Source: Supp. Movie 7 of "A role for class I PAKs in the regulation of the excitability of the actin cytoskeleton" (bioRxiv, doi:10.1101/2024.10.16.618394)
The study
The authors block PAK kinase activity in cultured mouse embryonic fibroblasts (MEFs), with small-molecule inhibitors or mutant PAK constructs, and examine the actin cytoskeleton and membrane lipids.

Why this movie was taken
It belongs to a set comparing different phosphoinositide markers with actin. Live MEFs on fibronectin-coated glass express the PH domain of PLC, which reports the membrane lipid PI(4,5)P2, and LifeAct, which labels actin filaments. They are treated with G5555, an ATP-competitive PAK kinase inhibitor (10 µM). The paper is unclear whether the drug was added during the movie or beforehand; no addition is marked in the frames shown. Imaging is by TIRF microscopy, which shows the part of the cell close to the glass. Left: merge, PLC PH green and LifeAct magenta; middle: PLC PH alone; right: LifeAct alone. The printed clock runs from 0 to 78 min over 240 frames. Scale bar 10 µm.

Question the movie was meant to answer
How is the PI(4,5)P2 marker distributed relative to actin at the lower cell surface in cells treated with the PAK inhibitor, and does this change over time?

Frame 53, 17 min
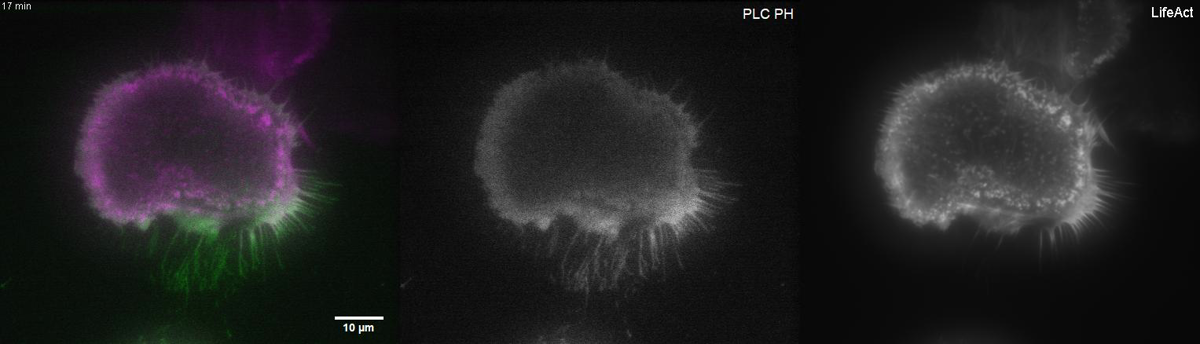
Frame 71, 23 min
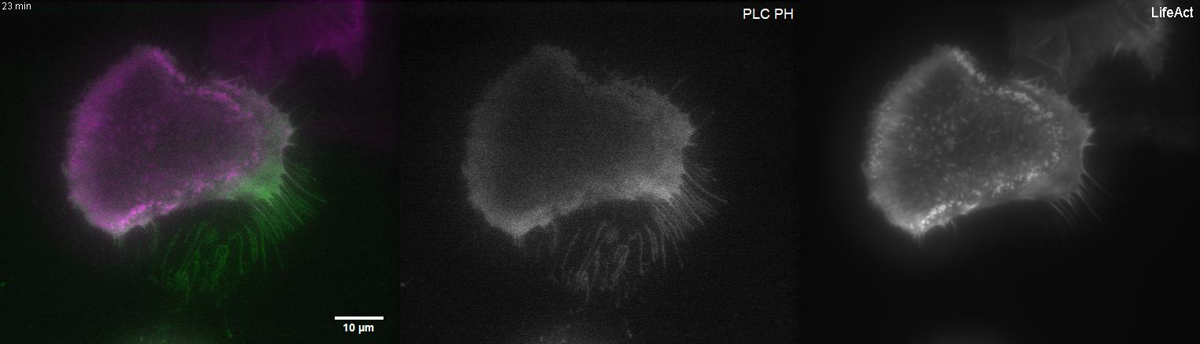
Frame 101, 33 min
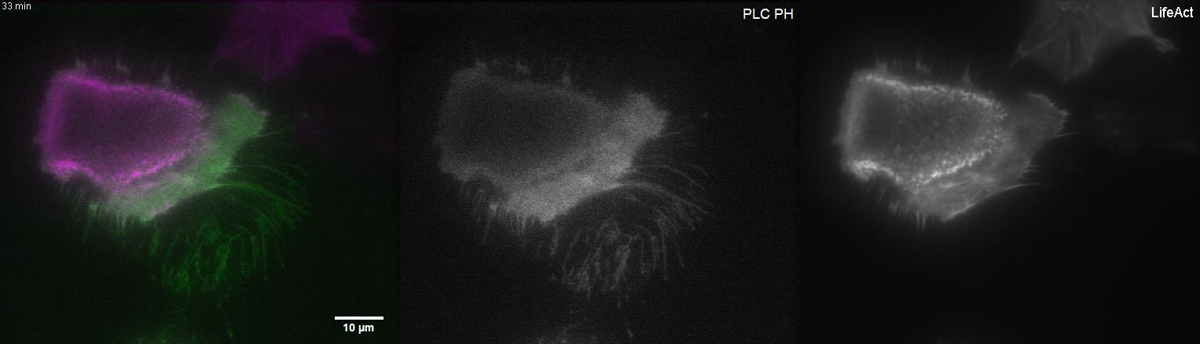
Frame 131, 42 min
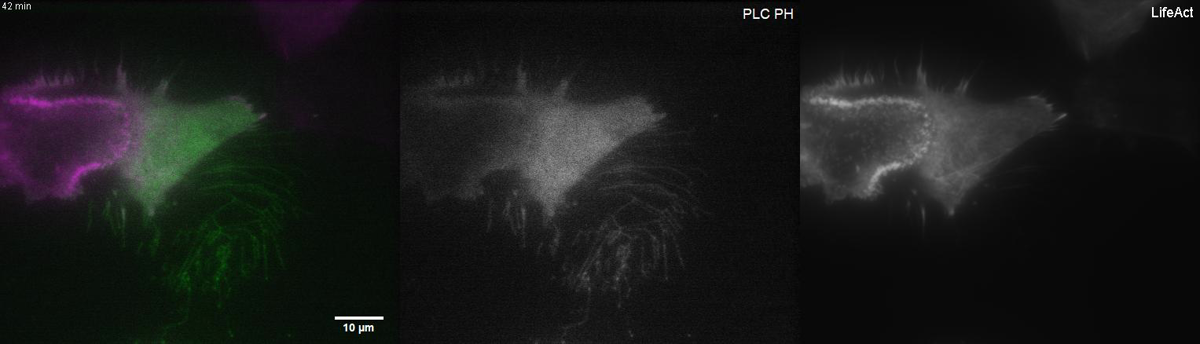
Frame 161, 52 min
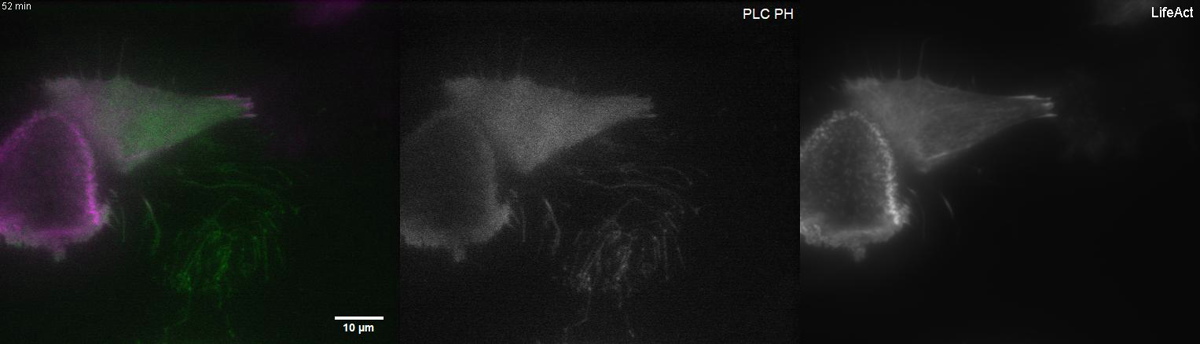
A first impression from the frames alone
PI(4,5)P2 marker territories follow a moving ring of actin foci, and reverse when the ring reverses. Seen: PLC PH is low inside the ring and high outside. It rises where the foci withdraw (about 17-42 min). It then falls on the strip behind the ring when foci return (about 66-69 min). It never peaks on individual foci. Established: in Dictyostelium actin waves, PI(4,5)P2 is lower inside the wave and higher outside. Inference: one fibroblast holds two interconvertible membrane states, and the actin ring is their moving border. The reversal is the strongest evidence, because two cells with fixed, different expression would not make one patch rise and then fall, unless they slide over each other.

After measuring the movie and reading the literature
Lipid marker rises where actin ring retreats
In one fibroblast treated with a PAK inhibitor, a marker for the membrane lipid PI(4,5)P2 brightened about threefold where a travelling ring of actin spots withdrew and dimmed modestly the one time the ring came back, much as already described for actin waves in Dictyostelium.

This rests on one cell. No neutral membrane dye, second lipid marker or untreated cell with this marker was available, so what causes the change is untested.

The cell carries a closed ring of actin foci on its lower surface. The PI(4,5)P2 marker is dim inside it and bright behind it. The first reader said this pattern moves with the ring and reverses with it. The pixels support the first part strongly and the second in part.

In the main withdrawal the boundary of the marker travels with the foci. At fixed places it rises about 3.3-fold as the foci pass, while LifeAct before and after is equal (x1.02). The rise is specific to the passage, x3.54 against x0.93 in a later window, but an early window already gives x1.79, so the front is broad and leads the foci. A second withdrawal, from the old tail in frames 1-25, shows the same rise. That is two of two.

The single return is weaker. Over all neck pixels that stay inside the cell, the marker falls by a median 14%; 46% of them fall by over 10% and then recover by over 10%, against none in the body. The foot of the cell does not follow. The marker does not peak on foci.

The best explanation is the familiar actin-wave territory, poor in PI(4,5)P2 inside and richer behind. Support comes from other cells in the paper: PIP3, PI(3,4)P2 and PAK markers inside rings, and loss of rings under a PI3K inhibitor. In Supp. Movie 6 the PIP3 marker falls behind the ring along one line, but only weakly when sampled without selection. Thin rear lamella could add up to about twofold in TIRF; a threefold change with level LifeAct makes this unlikely as the only cause. Two overlapping cells are unlikely, though a cleft appears at times.

The ring is not an even border: rear contrast is about 3.4, front contrast about 1.5-1.8, which thickness alone might give.

The paper states and plots the exclusion, apparently from this same cell, but no time course. In Dictyostelium the same probe gave 1.29 ahead of expanding and 1.72 behind retracting waves, with reversals. The finding is real and largely expected: a new case of a known behaviour.

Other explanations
(1) Height or thickness in TIRF: thin rear with two membranes in the field, thick cell body over the ring. For: lowers a membrane marker and raises cytosolic ones inside, as seen; the front lamella contrast (1.5-1.8, LifeAct also up 1.3-1.5) could be entirely this; no membrane dye. Against: at the rear LifeAct is x1.02 while PLC PH is x3.3, above the about x2 expected from two membranes (the limit is inference); sharp foci inside the ring show membrane in the field. A partial contribution is likely; as sole cause about 13%.
(2) Two cells sliding over each other. For: a dark cleft at frames 144-171 and 219-226. Against: the high area shrinks to about a third and reforms elsewhere; no internal edge at 201-204; the fall lies within pixels inside the cell throughout. About 8%.
(3) Marker effects (IP3 binding, competition, bleaching). Bleaching cannot give a local rise; the others untested. About 4%.
(4) Display or frame artefact: no evidence.

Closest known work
Nearest: PMC3199247 (opened), Dictyostelium ventral actin waves, same PLCdelta1 PH probe in TIRF: outside/inside 1.29 ahead of an expanding wave and 1.72 behind a retracting one; the waves reverse and the marker declines on expansion. Same geometry, reversal and front/rear difference. Different: organism, PAK inhibition, slower front (6.5 against about 1.3 µm/min), larger rear contrast (about 3.3). Left as new: size and timing in one PAK-inhibited fibroblast.
PMC12273633 (passages opened): journal version of this study, same exclusion statement, no PLC PH time course in the passages read.
PMC12111861 (passages opened): review of frustrated phagocytosis in macrophages; PI(4,5)P2 depleted inside the wave, with a PI(4,5)P2 wave preceding actin, not seen here.
Zhan 2020, Masters 2016 and Gerhardt 2014 are cited by the source for the same rule; not opened.

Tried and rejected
Sharp step at the ring: rejected, graded over about 10 µm. Delay of marker recovery after foci loss: not found. Rise confined to the passage: rejected, part of it comes earlier (x1.79 in the early null window). Marker on foci: not found where LifeAct differs clearly. My first front contrast (median 1.3): replaced, it sampled inside the ring; now 1.5-1.8. Uniform fall of the whole neck and foot on return: rejected, 58% of neck pixels and 17% of foot pixels fall by over 10%. Clean mirror image by PIP3 marker: only weak without selection.

